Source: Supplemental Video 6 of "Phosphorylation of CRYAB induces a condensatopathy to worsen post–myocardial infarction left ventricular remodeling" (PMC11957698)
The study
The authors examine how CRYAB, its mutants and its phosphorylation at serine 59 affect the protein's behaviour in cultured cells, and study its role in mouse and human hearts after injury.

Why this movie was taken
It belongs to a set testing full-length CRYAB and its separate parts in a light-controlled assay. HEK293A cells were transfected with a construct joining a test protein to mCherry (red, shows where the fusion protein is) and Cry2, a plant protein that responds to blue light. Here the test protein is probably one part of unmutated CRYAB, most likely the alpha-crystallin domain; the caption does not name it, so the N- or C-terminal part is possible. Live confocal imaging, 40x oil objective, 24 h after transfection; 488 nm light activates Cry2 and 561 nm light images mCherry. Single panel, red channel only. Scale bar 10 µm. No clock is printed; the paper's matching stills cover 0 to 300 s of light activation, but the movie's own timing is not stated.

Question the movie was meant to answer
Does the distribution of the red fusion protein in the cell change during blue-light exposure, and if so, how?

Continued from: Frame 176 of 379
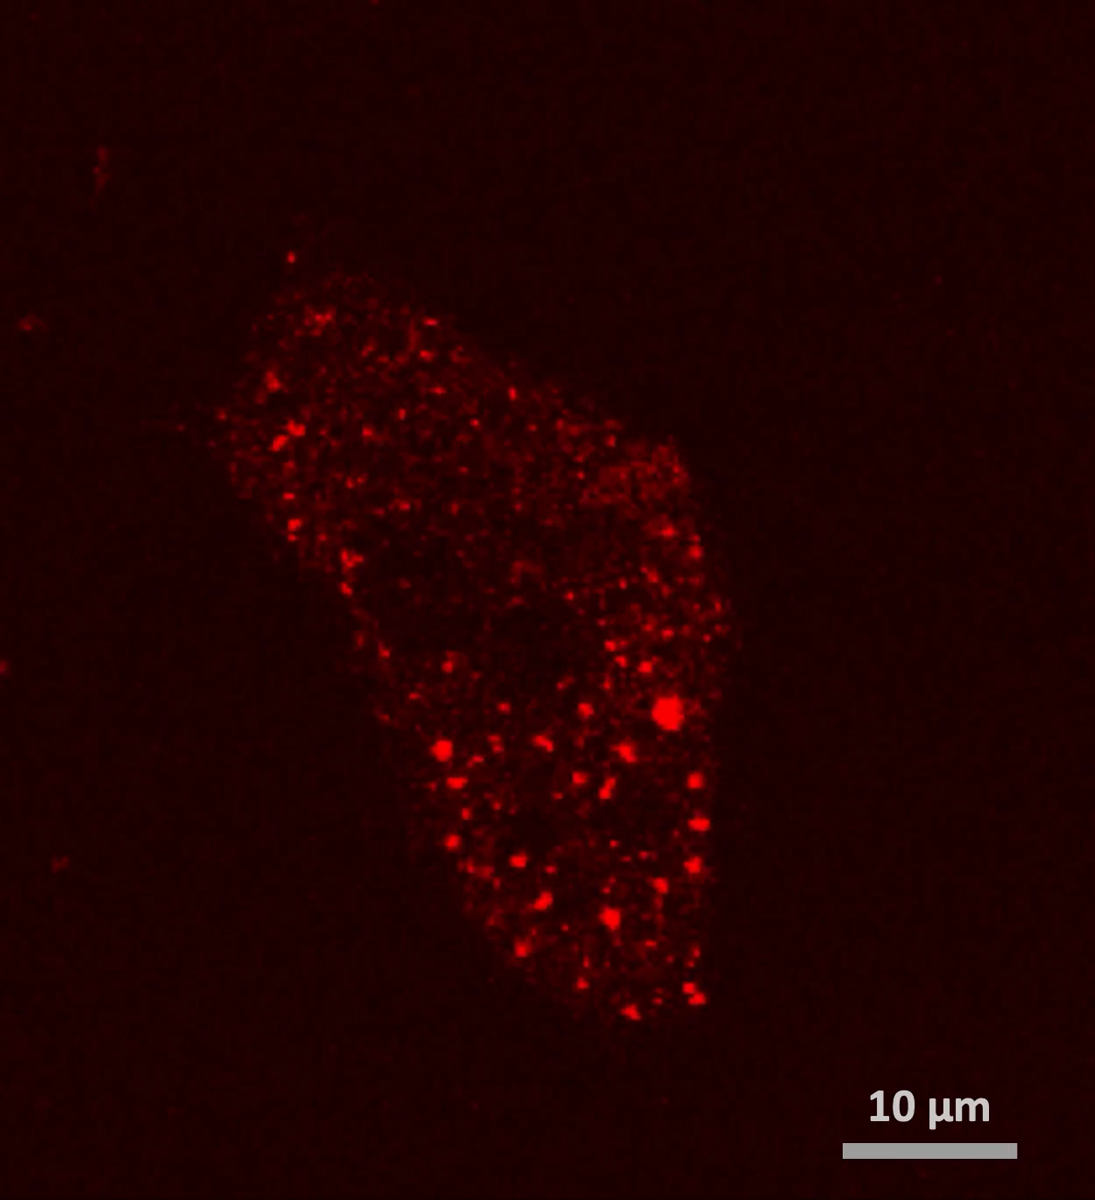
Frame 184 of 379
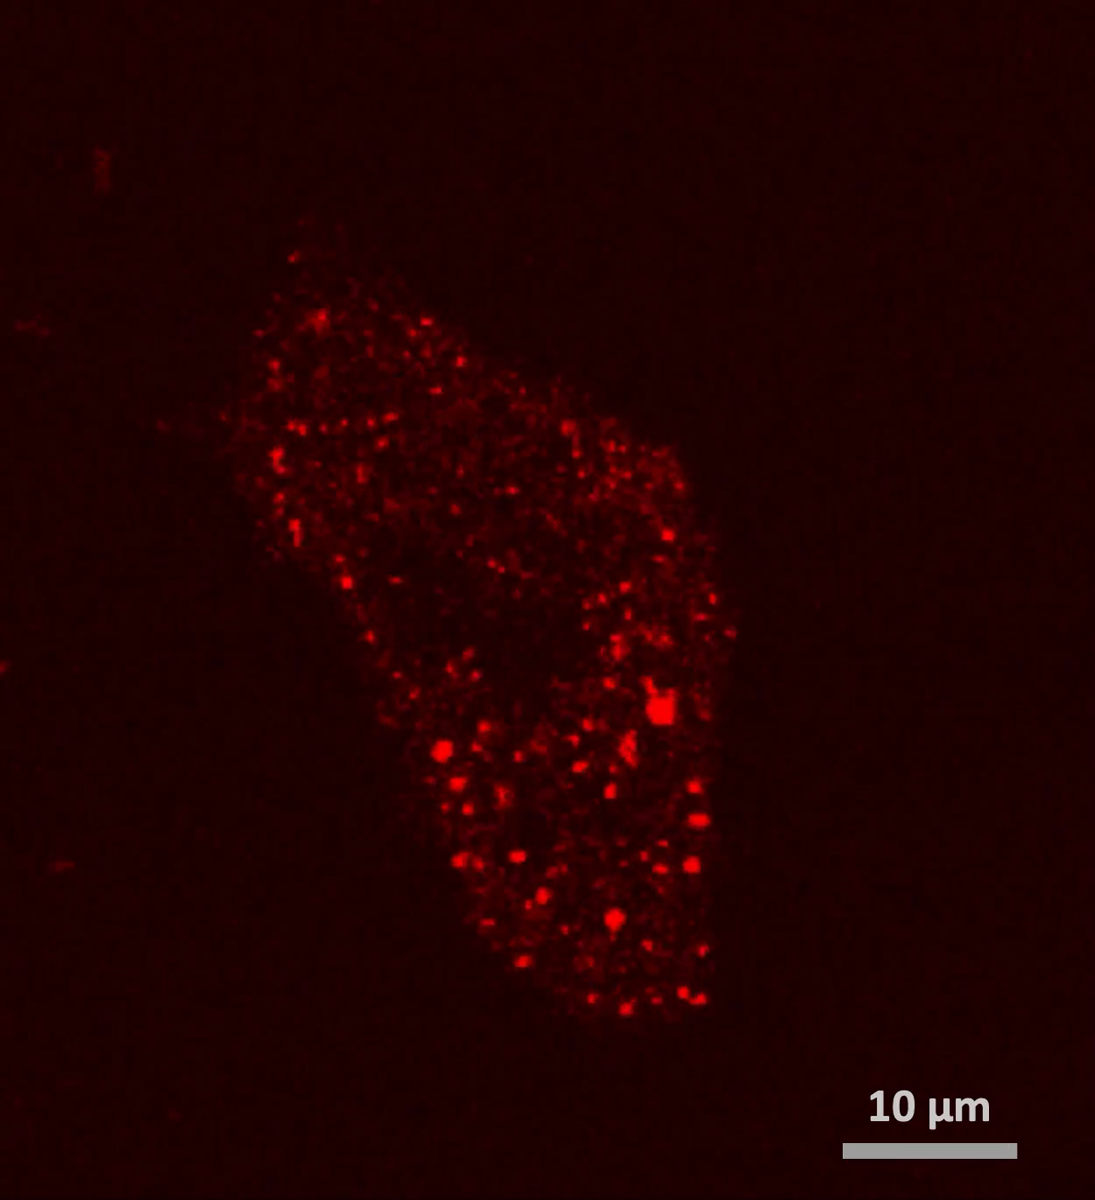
The fusion protein's foci are moving again, and the two fresh scans in this interval now support growth of the largest focus. It stretches in the first scan, then has a compact body of about 1.8 µm with a small bud-like neighbour on its nuclear side. Because its breadth has lasted over several independent scans, the doubt I raised at frame 176 about a brief focal shift is weaker. The neighbour could be a small focus docking or fusing, but it appears only in the last scan, so contact at another depth remains possible.

The focus just below it becomes elongated and streaky, probably because it moved during the scan. Along the cell edge the upper two foci close from about 2.5 to 2 µm, while the lower pair that had parted by frame 169 stays about 2.6 µm apart, again suggesting jostling in crowded cytoplasm, without merging.

The small foci beyond the nucleus rearrange, and dispersed protein remains. Over two scans any further conversion is too small to separate from scan-to-scan variation, so rearrangement is what stands out here.

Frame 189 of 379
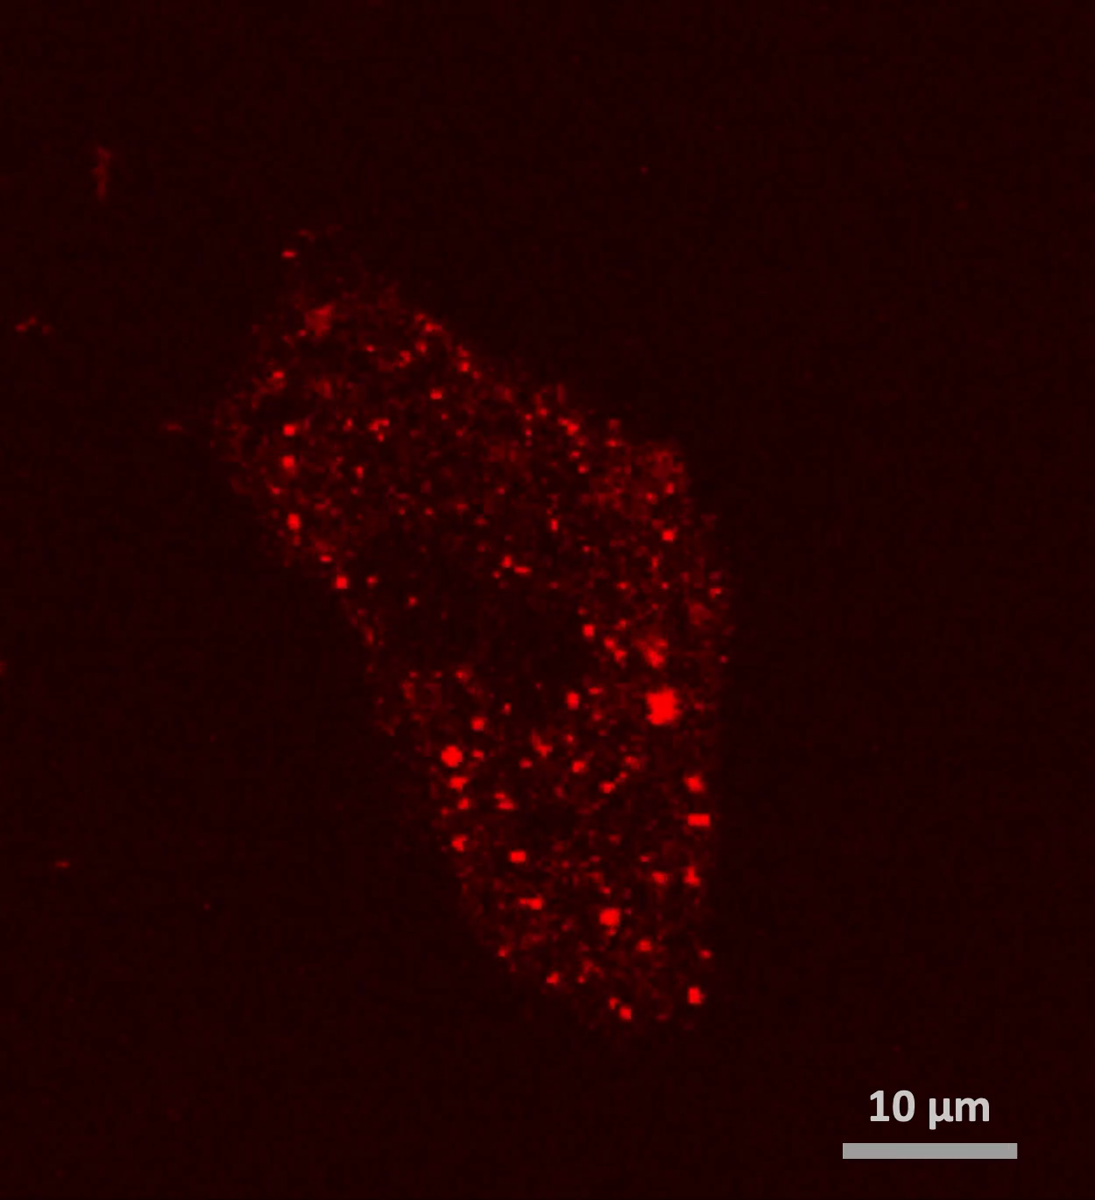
The fusion protein's foci are still being rearranged, and this interval gives the best candidate yet for coalescence. At the far cell corner, two small foci about 1 µm apart become one lobed body in the next scan, then a single compact focus by frame 189. That sequence suits fusion and relaxation of a liquid-like condensate, but with only three scans, one partner could also have passed over the other or left the focal plane.

The largest focus loses its bud by frame 185, when a small neighbour sits on its lower nuclear side. That neighbour is gone by 189, while the main body remains about 2 µm across. Absorption is possible, but no clear growth step marks it.

Along the nearby edge, the upper two foci stay about 2 µm apart while the third moves away and dims, so encounters do not generally end in merging. Dispersed protein persists beyond the nucleus, and conversion is still partial.

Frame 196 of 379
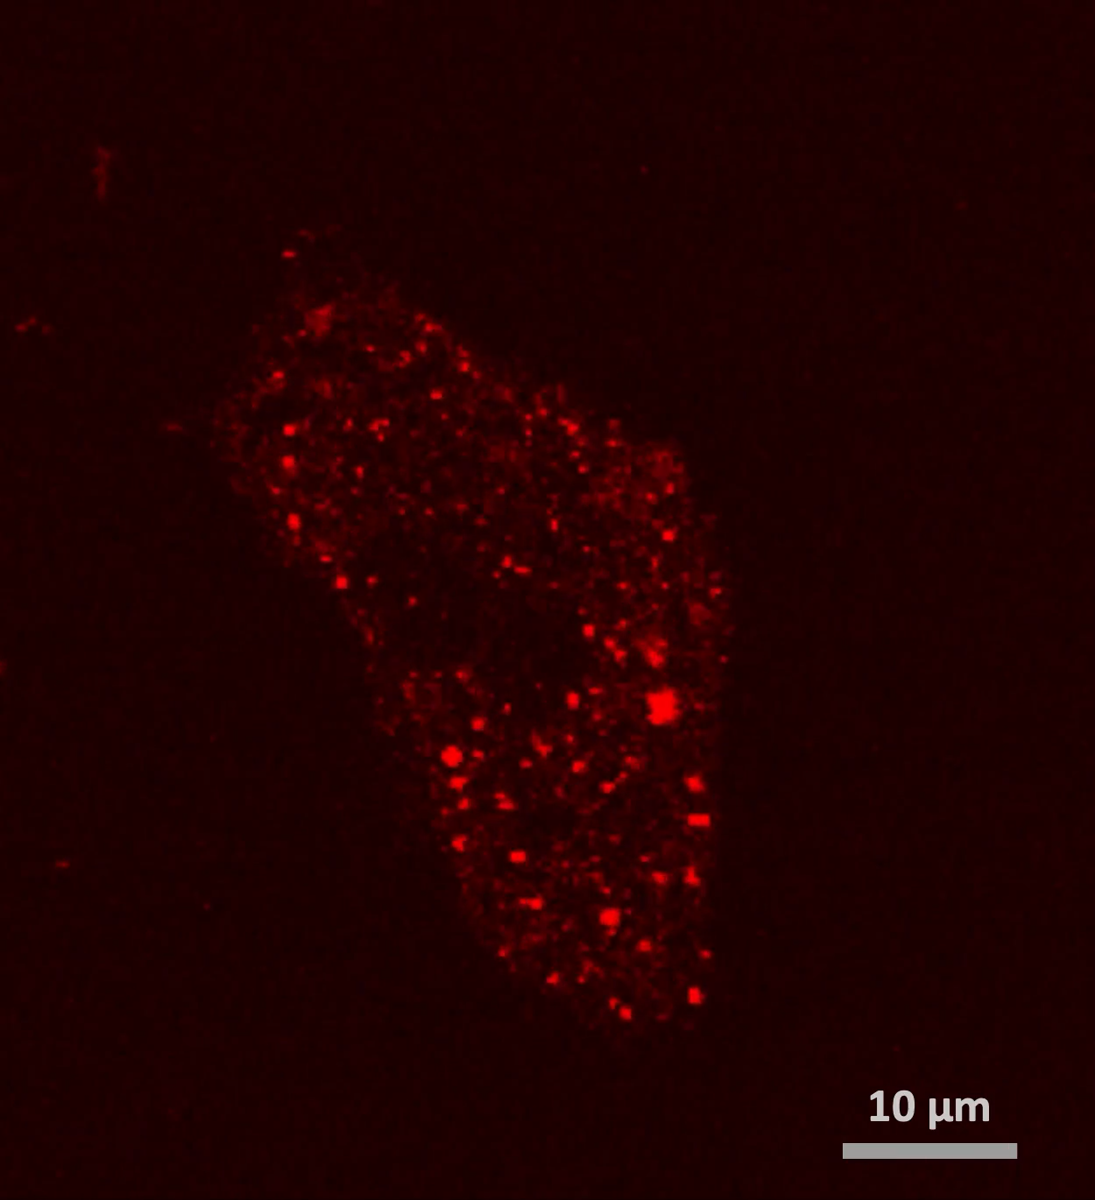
The fusion protein shows no visible change over this interval: the largest focus, the foci along both cell edges, the small foci beyond the nucleus and the fine speckle of the dispersed pool all match frame 189. This is again probably one confocal scan held on screen, so it says nothing about whether the condensates have stopped moving, growing or exchanging with soluble protein.

It also leaves the possible coalescence at the far cell corner untested. The single compact focus there still rests on one scan, so its presence throughout these frames does not show that a fused body has relaxed and stayed together. The same holds for the neighbour that disappeared from beside the largest focus. A fresh scan in which the corner focus stays single would favour fusion, while two foci reappearing would favour overlap or a partner briefly out of focus.

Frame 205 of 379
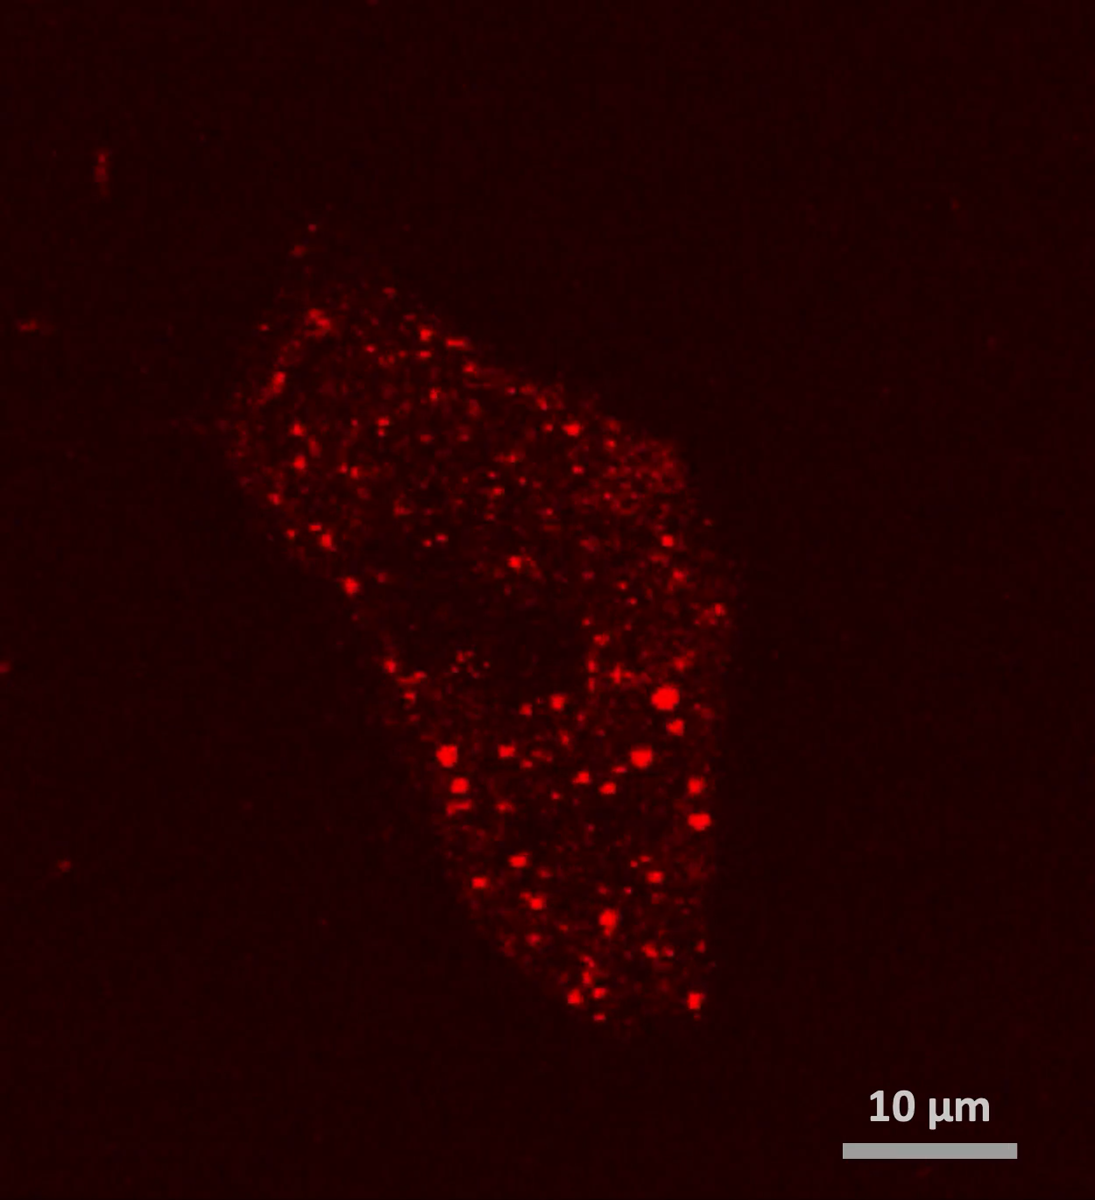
The fusion protein's foci keep moving and probably coarsening, and fresh scans now give the test I asked for: the focus at the far cell corner stays single and compact in all three. That favours fusion over a brief overlap, although a partner lost permanently from the focal plane would look the same.

A second candidate appears in the cytoplasm below the largest focus. Several small foci there give way by frame 201 to one rounded body about 1.3 µm across, which persists at 205. Local coalescence would explain this, as would a larger focus drifting into the plane.

The largest focus instead appears to shed a neighbour: a side bud is a separate small focus by 205, leaving a rounder body of about 1.6–1.7 µm. Its earlier breadth therefore probably included touching neighbours, so I was too confident about growth at frame 184. The upper edge pair remains about 2 µm apart, and dispersed protein persists.

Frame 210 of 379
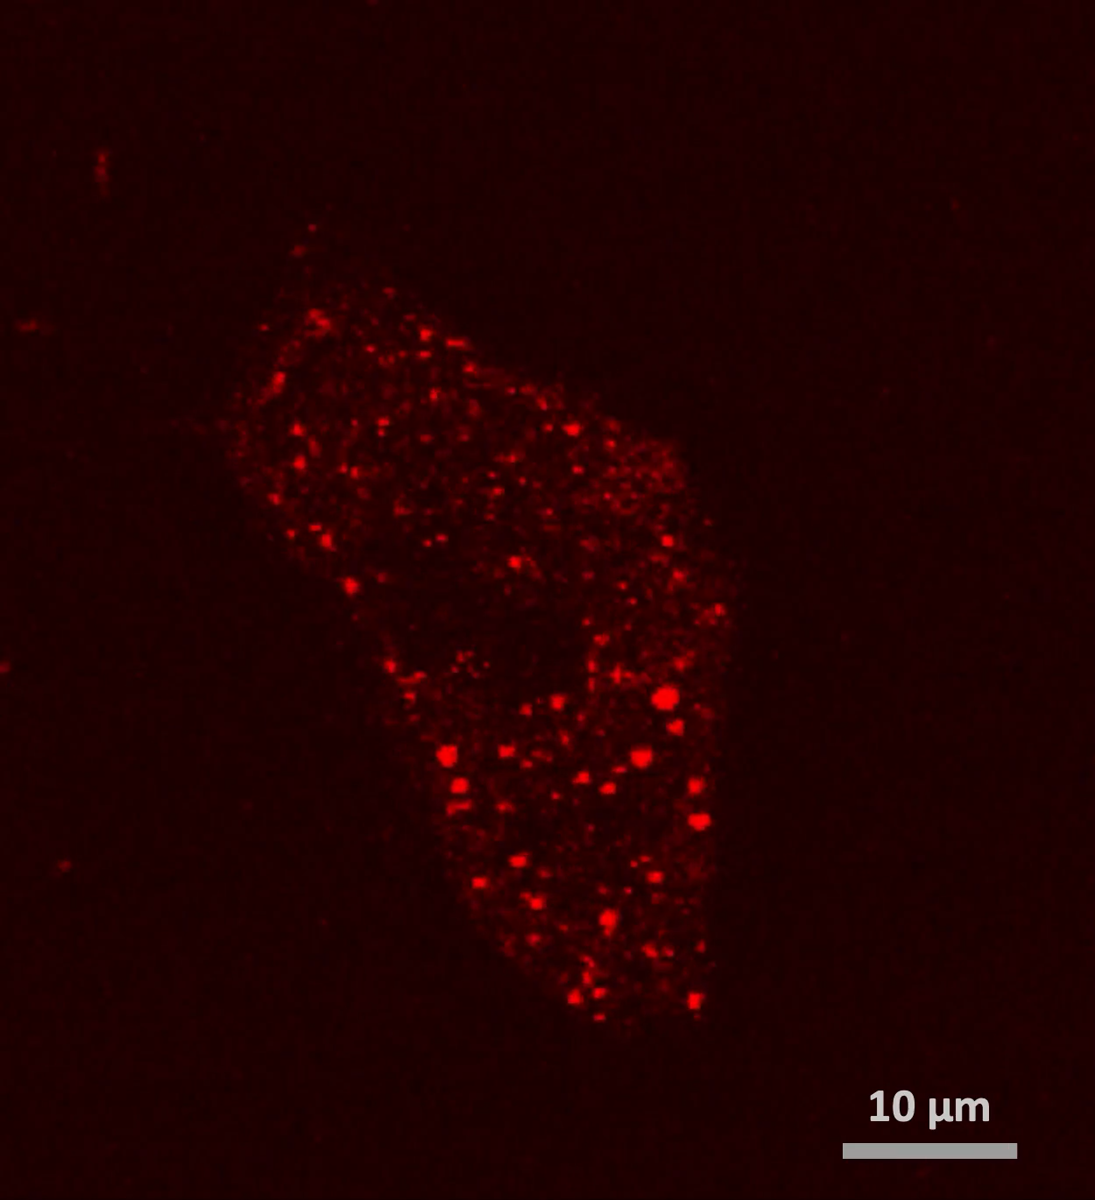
The fusion protein shows no visible change over this interval: the largest focus and its small separated neighbour, the foci along both cell edges and at the far corner, and the fine speckle of the dispersed pool all match frame 205. This is probably the same confocal scan held on screen, so it gives no information on whether the condensates are still moving, fusing or exchanging with soluble protein.

The most recent events therefore gain no new support. The separation of the largest focus from its neighbour still rests on one scan, and the rounded body in the cytoplasm below it has not been tested further as a product of coalescence. If the neighbour stays apart in the next scans, the two were probably only touching. If it rejoins and the pair rounds up, that would favour liquid-like fusion.

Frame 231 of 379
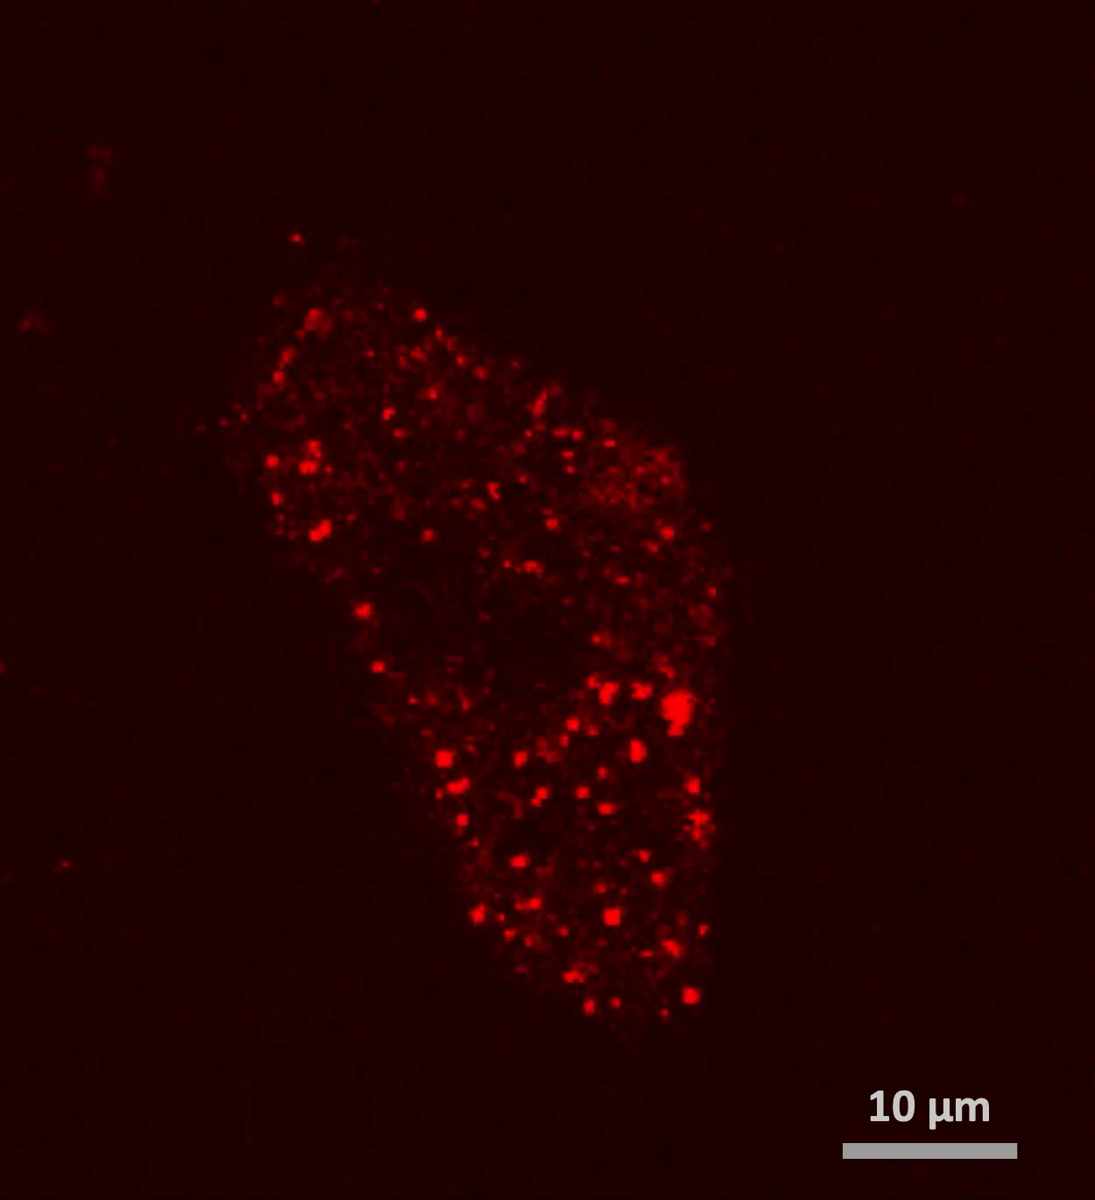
The fusion protein's foci are still meeting, and the largest focus now docks with its lower neighbour more than once, which falls short of the fusion I asked for. The neighbour stays separate until about frame 221, the two form one elongated body about 2.5 µm long by 224, and they lie just apart again at 227, when the main body is compact at about 1.7 µm. By 231 they are joined once more in a lobed body about 2 µm wide and nearly 3 µm long. Two other small foci have crowded its upper nuclear side at 227, so they may add to that profile. Joining, parting and rejoining without rounding up suits repeated docking more than a fusion in progress, whether because the material is viscous or gel-like or because the two overlap at different depths.

Along the nearby nuclear border, faint small foci give way to a few brighter ones from about frame 217 that persist, consistent with continued recruitment or local merging. The rounded body below the largest focus and the single far-corner focus also last through these scans, which strengthens the case that both are lasting bodies. The upper edge pair still stays apart, so contact and merging remain selective, and some dispersed protein remains.

